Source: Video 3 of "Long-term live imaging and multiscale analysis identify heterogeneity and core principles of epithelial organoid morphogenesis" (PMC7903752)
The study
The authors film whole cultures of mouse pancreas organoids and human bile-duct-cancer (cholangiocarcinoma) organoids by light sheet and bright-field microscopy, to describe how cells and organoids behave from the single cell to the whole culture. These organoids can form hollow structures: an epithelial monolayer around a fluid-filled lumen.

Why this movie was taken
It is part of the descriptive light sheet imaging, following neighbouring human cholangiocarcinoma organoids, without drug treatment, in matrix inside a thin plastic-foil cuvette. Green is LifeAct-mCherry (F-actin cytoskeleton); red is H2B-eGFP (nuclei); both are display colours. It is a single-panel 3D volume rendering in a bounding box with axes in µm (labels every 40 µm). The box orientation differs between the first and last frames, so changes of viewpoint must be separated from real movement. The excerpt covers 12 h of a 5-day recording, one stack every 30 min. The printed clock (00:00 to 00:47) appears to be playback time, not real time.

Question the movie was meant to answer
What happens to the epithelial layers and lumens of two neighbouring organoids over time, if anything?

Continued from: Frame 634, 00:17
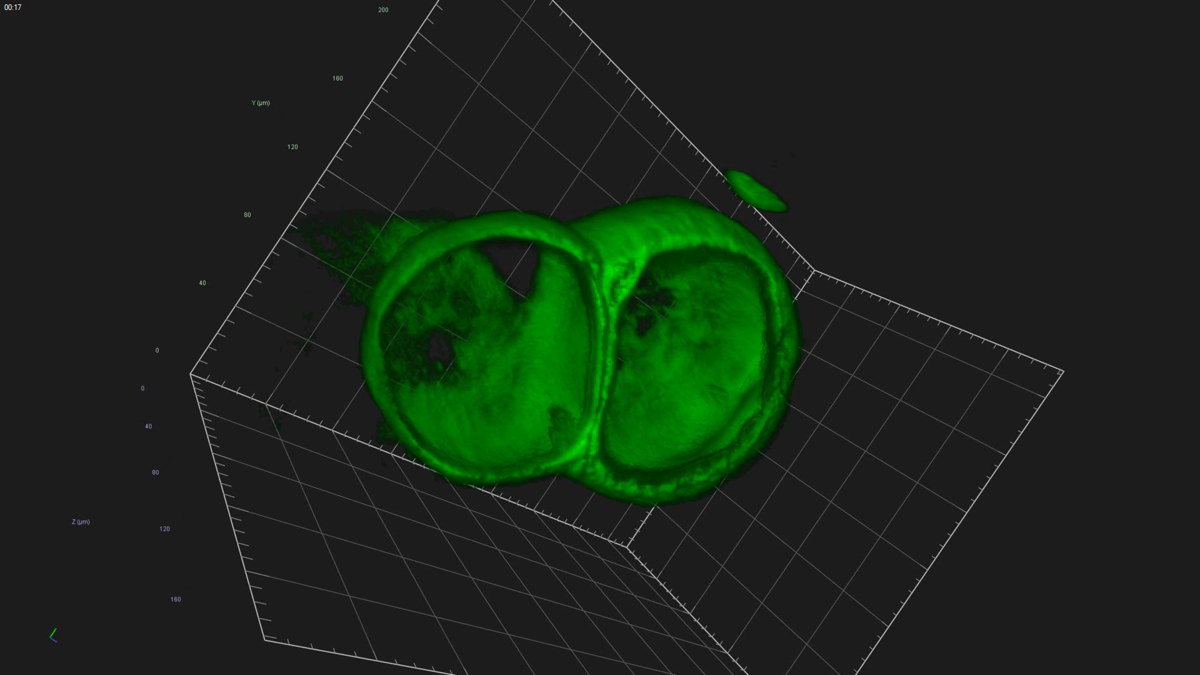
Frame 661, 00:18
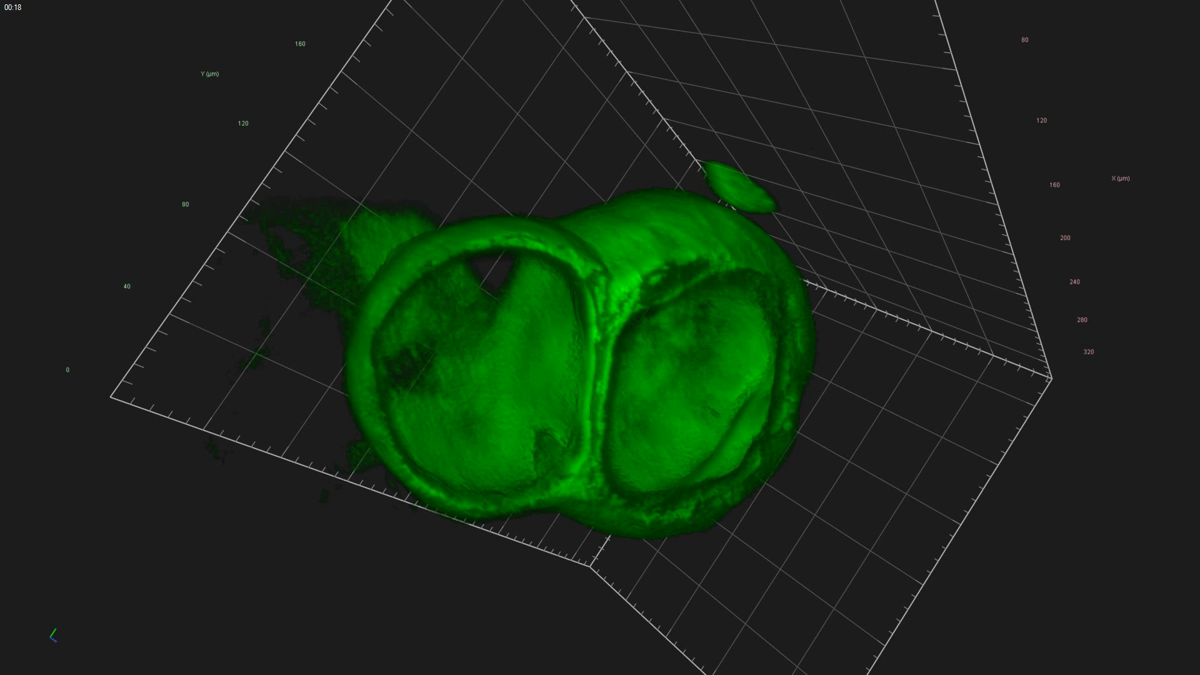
The two epithelia still hold separate lumens as the clock advances one step, to 00:18. The septum's paired F-actin lines run unbroken from notch to notch, so both apposed monolayers keep their actin cortices and none of their cells have visibly been drawn into the outer wall. Most of the apparent widening comes from the turning, approaching view, so I can't measure further luminal filling here.

The ragged patch near one notch keeps its place and roughly its size at the new time point, which argues against a rapidly spreading breach there, though it could still be a thin region. A hole in the smaller organoid's far wall becomes merely dim, supporting weak signal over rupture. The F-actin-rich wedge at the other notch persists, but its mottled interior fades as the cut moves, so the idea of crowded cells remains unproven.

The septum now looks straighter, so its earlier bow is weak evidence for unequal luminal pressure.

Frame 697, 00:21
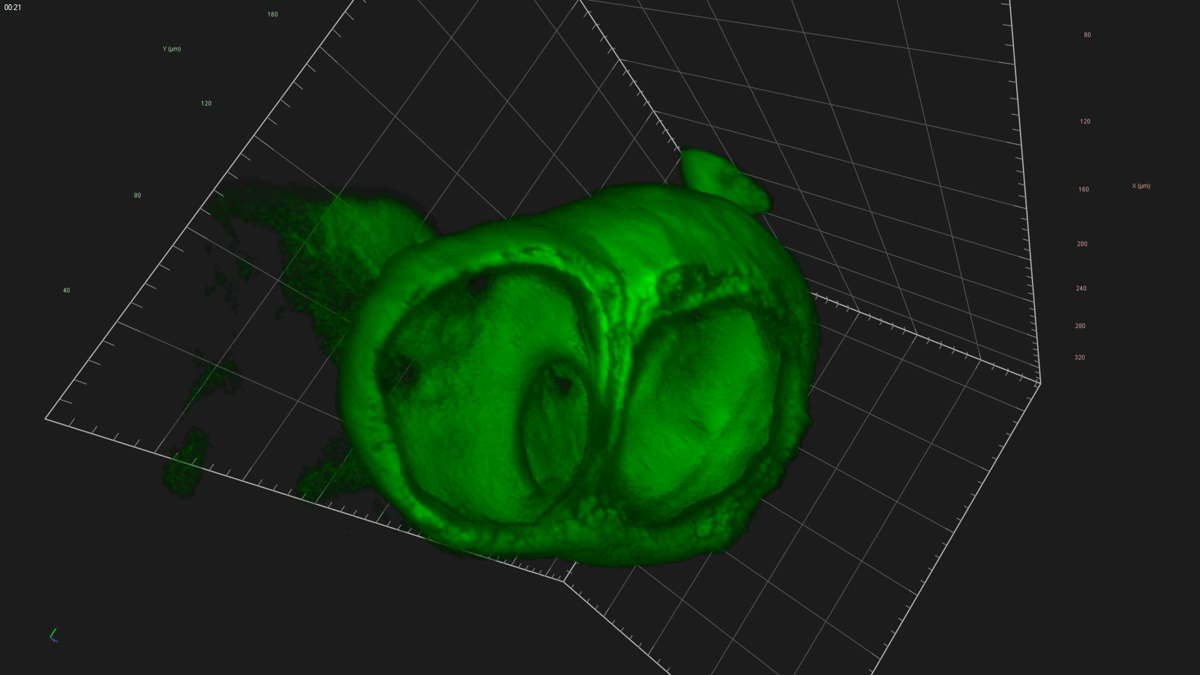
The partition between the two organoids gives way here, and their lumens probably join. Up to 00:19 the septum looks intact. At 00:20 a smooth-edged oval hole appears in its face, below the cut and close to one notch. By 00:21 the hole is about twice as long, and the larger organoid's far wall seems to show through it. The view turns during 00:18 but is nearly still from 00:19, so it doesn't explain this change.

The hole opens beside the ragged patch rather than within it, and takes in its position only at the next time point. The patch therefore marks the neighbourhood of the breach, probably a thin or actin-poor corner of the septum, but is not itself the first gap. The rounded rim suggests that the two monolayers have joined around the hole, while tension in the stretched septum pulls its edge back. No bright F-actin ring marks a purse-string, and the trigger isn't visible.

The paired F-actin lines persist toward the opposite notch, while the outer notch nearest the hole flattens. This supports one-sided remodelling, with septal cells perhaps moving into the shared wall.

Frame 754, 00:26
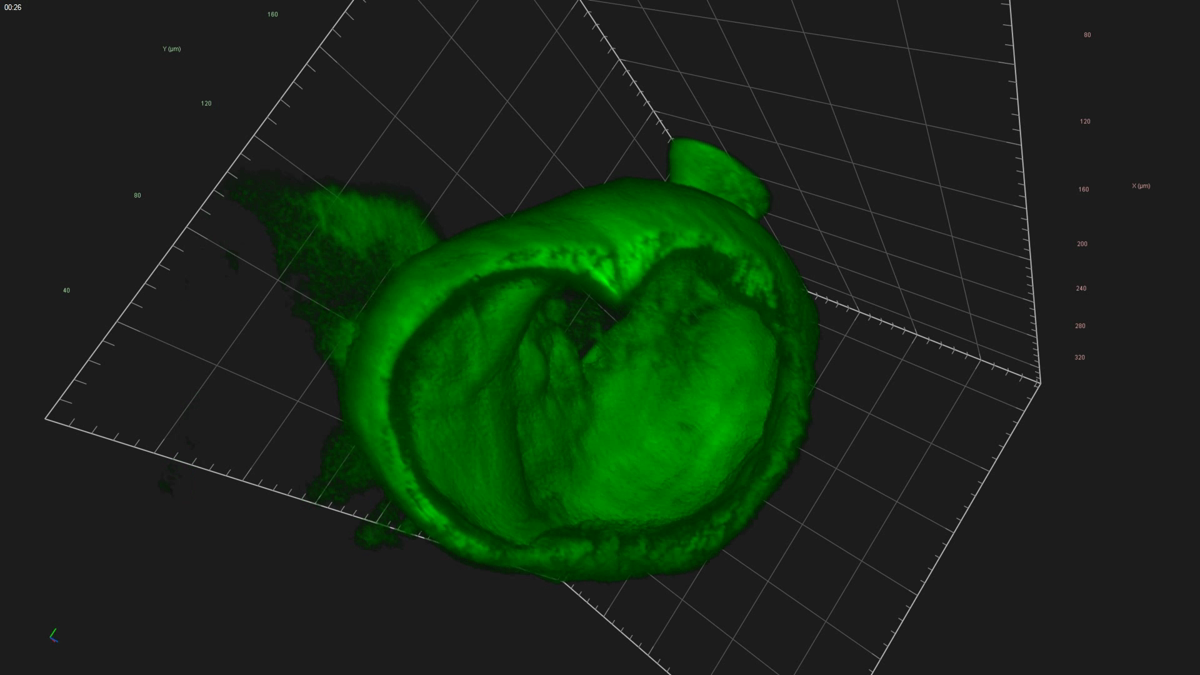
The hole now grows through most of the partition, so the two organoids share one broad lumen inside a common epithelium. At 00:22 it widens while a thin septal edge still crosses the cut. By 00:23 that edge has parted, leaving an F-actin-rich wedge at the opposite notch and a curved rim deep in the smaller organoid. The fast phase ends there; through 00:26 the wedge shortens only slowly.

The rim probably retracts because the septum is under tension, and its cells may be drawn into the outer wall. The wedge keeps its paired F-actin lines, so the two layers seem to recoil together rather than peel apart. The notch near the hole rounds out with little overall enlargement, as expected of remodelling more than filling. This confirms that the inward band seen earlier at 00:24 was a partition remnant.

A gap in the far wall behind the wedge grows, but the shell doesn't collapse, so weak signal is likelier than rupture. F-actin ridges there could be folded wall or gathered septal cells.

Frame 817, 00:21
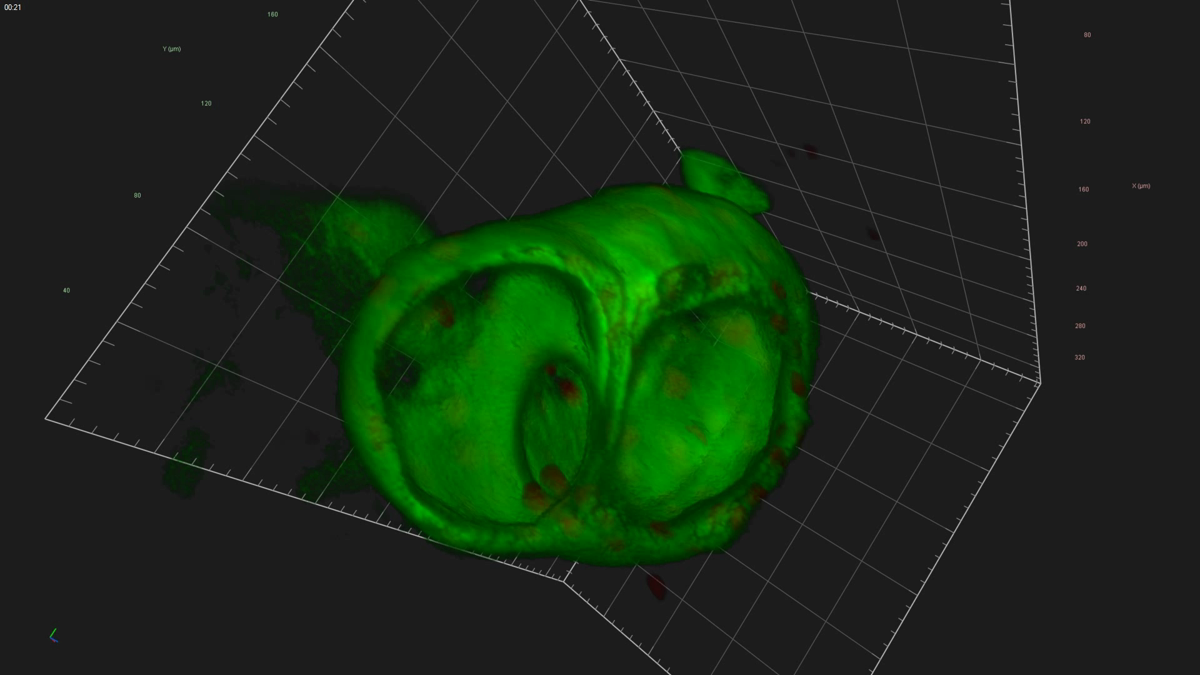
The partition is not re-forming: the clock edges past 00:26, then runs back to 00:21, so this is the breakthrough replayed in reverse. Read forward, the hole at 00:21 lengthens by 00:22, and by 00:23 the septum is reduced to an F-actin-rich wedge. The wedge then shortens slowly, as if its cells are being drawn into the outer wall by tension.

H2B, displayed again, adds the cells. At 00:21 and 00:22 nuclei lie at both ends of the hole. Those at the end away from the near notch keep their place as the rim retreats past them, and more come into view beside them, so they most likely belong to the far wall uncovered by the opening, not to septal cells gathered at the rim. The nuclei at the notch end could be septal or outer-wall cells. All look like whole nuclei rather than fragments, so nothing here points to cell death as the trigger.

The gap behind the wedge changes irregularly rather than growing steadily as I suggested, which further favours weak signal or folds over rupture.

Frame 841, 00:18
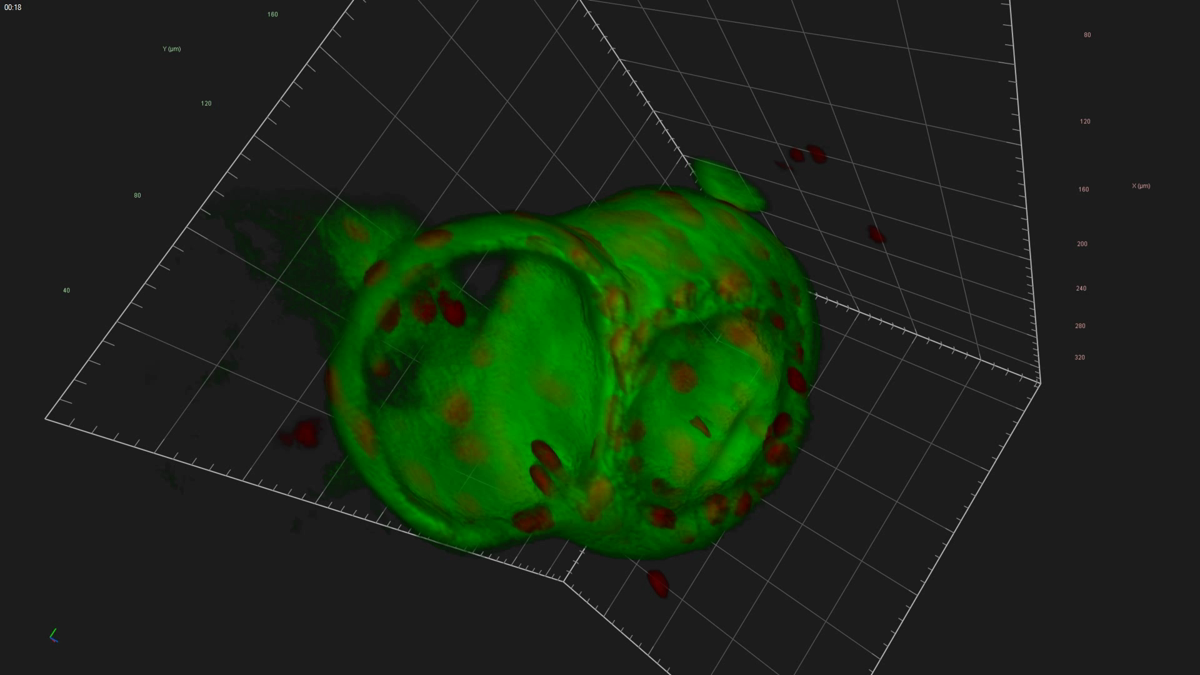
The partition isn't healing: the clock runs back from 00:21 to 00:18, replaying the breakthrough in reverse. Read forward, the septum is whole at 00:18 and 00:19, a small oval hole opens at 00:20, and it is much longer by 00:21, so the opening is abrupt after a long period of stable adhesion.

H2B adds that two elongated, intact nuclei already lie side by side between the future breach site and the near notch before any hole is visible. The hole opens next to them, not over them. They then stay at its notch end and shift slightly toward the notch as it lengthens, so these cells did not arrive there by rim retraction, though the edge may carry them a little. Their nuclei show with little F-actin over them, unlike most neighbours, and they occupy the ragged patch seen earlier, which fits a locally thin or actin-poor site that gives way under tension. Whether these cells help open it is unknown.

More nuclei appear everywhere toward 00:18, partly a display change. Those along the septum's cut edge show it is cellular, consistent with paired monolayers.

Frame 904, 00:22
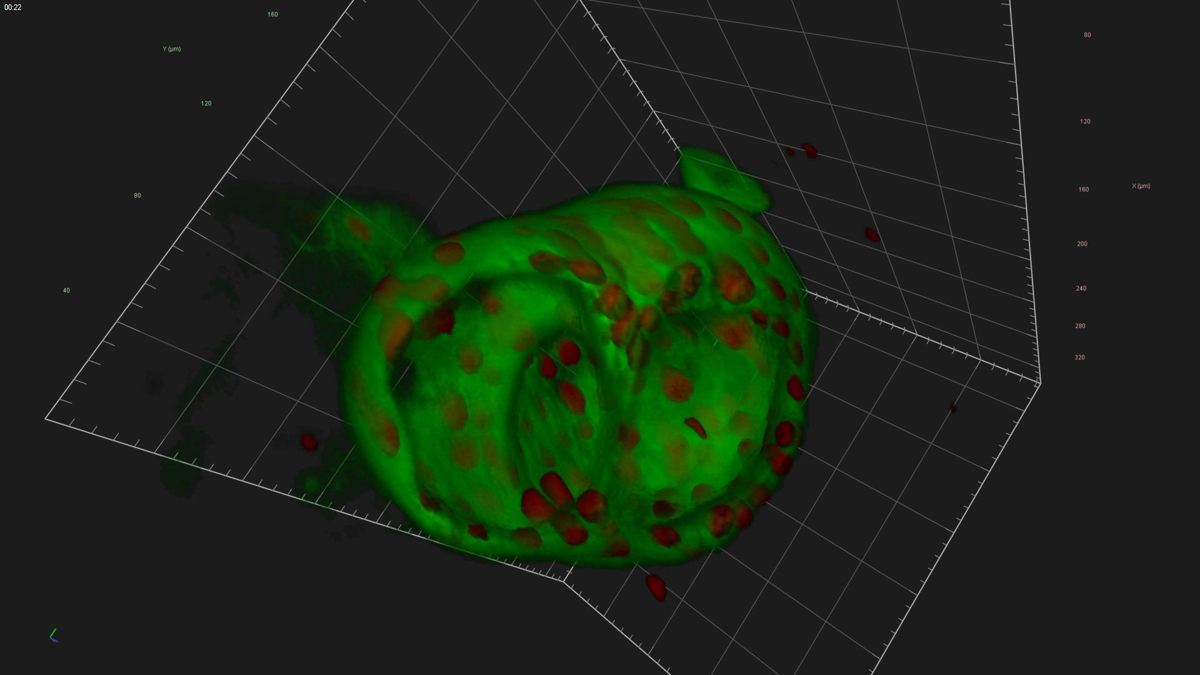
The partition gives way again as playback turns forward, and the nearby cells hold their places until it does. The clock dips to 00:16 before reaching 00:22. The two elongated nuclei already lie side by side next to the future breach site at that earliest point, so this local weakness or crowding precedes the hole by several time points. At 00:20 a small dimple-like hole opens right beside them. By 00:22 it spans much of the septal face, showing the larger organoid's streaked F-actin wall through it, a change of perhaps one to two hours.

No new nuclei arrive at the hole's near end: the neighbours grouped with the pair at 00:22 were already there before the breach. They are instead drawn together. The spacing between the pair and the nearest nucleus on the larger organoid's side falls by about half from 00:18 to 00:22, and the pair moves toward the notch. This fits a retracting septal edge, or contraction at the notch, pulling nearby cells into the shared wall, though I can't tell septal from outer-wall cells. Most nuclei midway along the septum's cut edge are gone by then. The nuclei at the far end hold still, as expected of the wall behind. The notch beside the pair smooths out, whereas crowded nuclei persist in the opposite wedge, supporting one-sided, tension-driven absorption of the septum.

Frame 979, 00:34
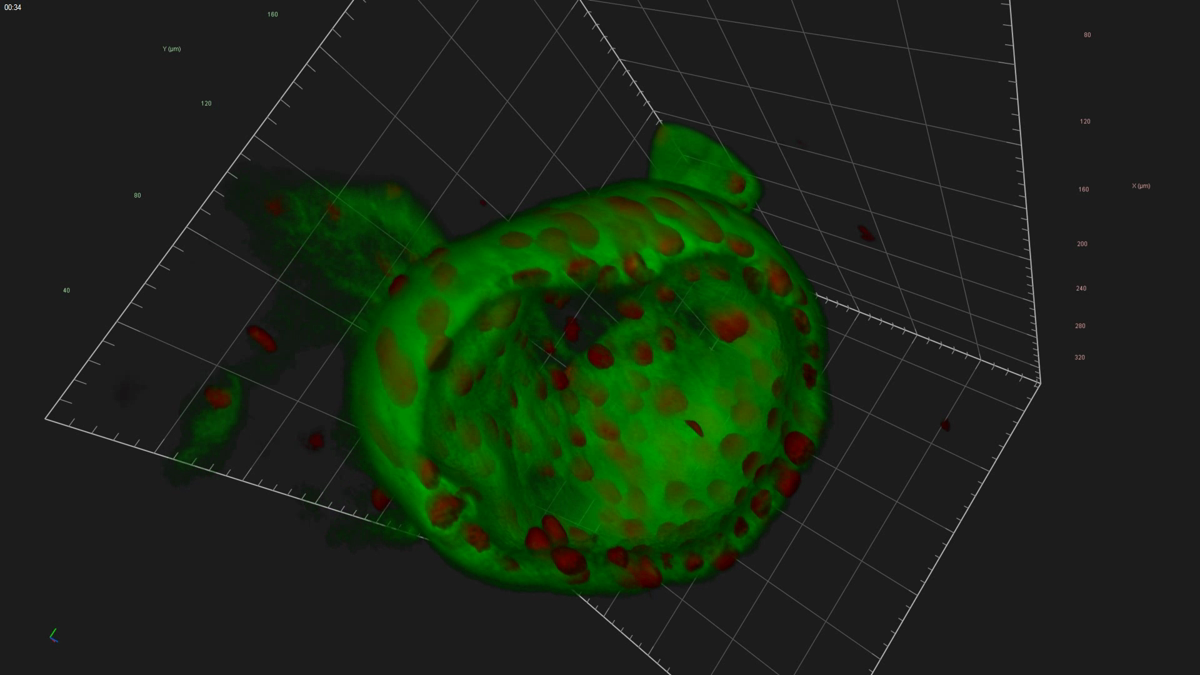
The merged epithelium now absorbs what is left of the partition, becoming one rounded shell around one broad lumen. The view is fixed, so the change is real. The opening takes in the rest of the septal face soon after 00:22, then the crowded F-actin-rich wedge shrinks more slowly to a small knob. By 00:34 its nuclei are spread in a row along a nearly smooth wall. Septal cells are probably drawn into the shell by tension, although some could be lost unseen.

The two elongated nuclei from the breach site stay intact beside the outer wall throughout, so those cells at least survive the opening. The shell enlarges only slightly, again favouring remodelling over filling. Its dark far region contains intact nuclei, so the gap is more likely weak LifeAct signal than rupture.

The outside strand extends again and a separate actin-labelled cell appears near it, so its earlier recession was not lasting. The fourth organoid also expands into view, with no sign of fusion.

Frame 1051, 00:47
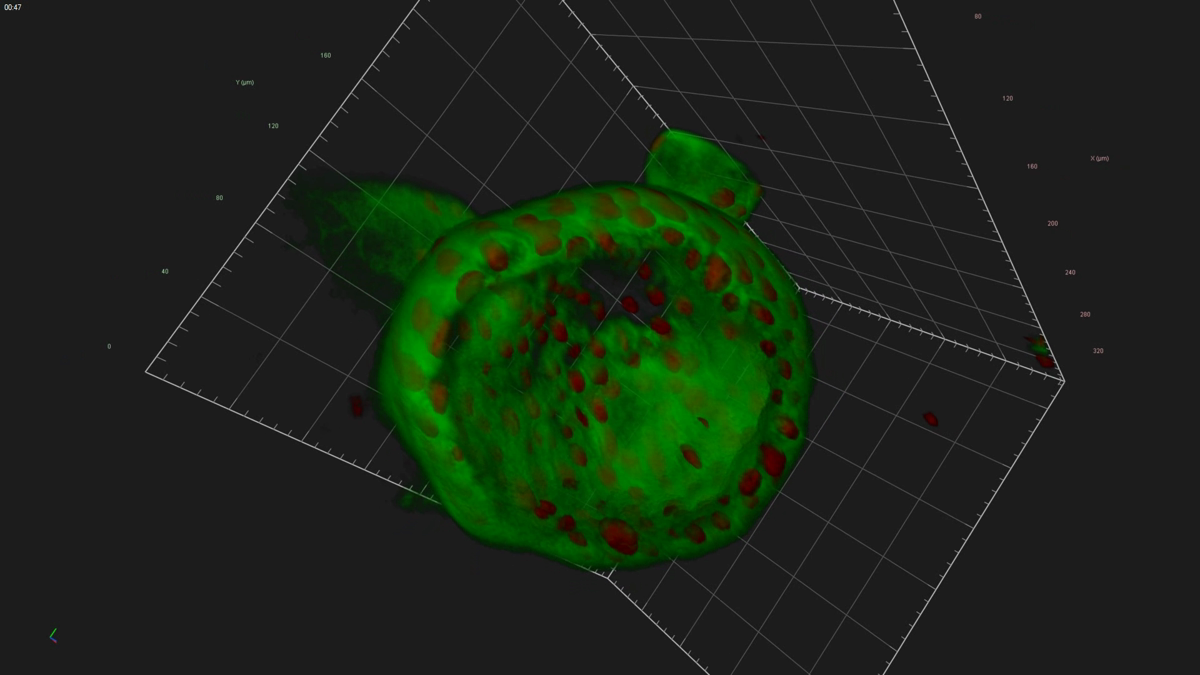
The merged epithelium now holds steady as a single rounded shell around one lumen, so fusion looks complete and lasting in this cut. No septum re-forms by 00:47, and while the view stays fixed, which is nearly the whole interval, the shell changes little in size. The late shrinkage is the view turning away. Luminal pressure and wall tension are probably near balance now that the partition is gone.

H2B-labelled nuclei become more numerous and crowded along the far wall near the former partition, where small F-actin bumps also form. These may be septal cells packed into the shared wall, although falling LifeAct signal over them could expose more nuclei. The gap there persists with whole nuclei inside it, again favouring weak signal over rupture.

The two elongated nuclei from the breach site remain intact to 00:44, drifting gradually toward the cut edge of the outer wall, and are missing at 00:45. They may simply have crossed the cut, or the cells may have moved, divided or been shed, so their later fate is unknown. The separate actin-labelled cell outside also disappears, while the neighbouring organoid behind the shell stays distinct.

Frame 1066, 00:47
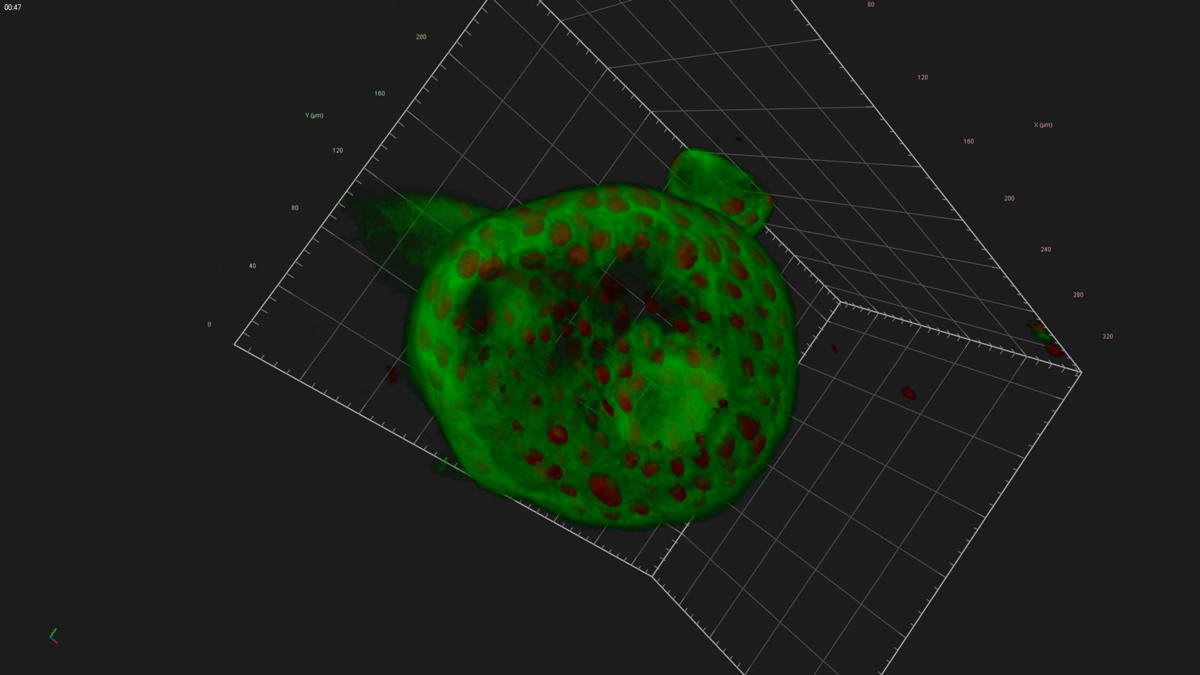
The merged organoid does not change here: the clock is held at 00:47 while the view turns and the virtual cut retreats, so the lumen's apparent closing is the near wall being put back, not wound-like healing.

That retreat helps test the fusion. As more of the near side is restored, it shows only a curved shell studded with H2B-labelled nuclei, and no septum or second wall appears across the lumen. My claim of one shared lumen rested on a single cut; it now has support from more depths, although the restored wall partly hides the interior.

The restored nuclei are mostly whole and spaced through an F-actin-labelled layer, as expected of a continuous monolayer under tension. One is much larger than its neighbours, perhaps a polyploid tumour cell or one preparing to divide, though nearness to the viewer may exaggerate it. Their rising number is exposure, not proliferation.

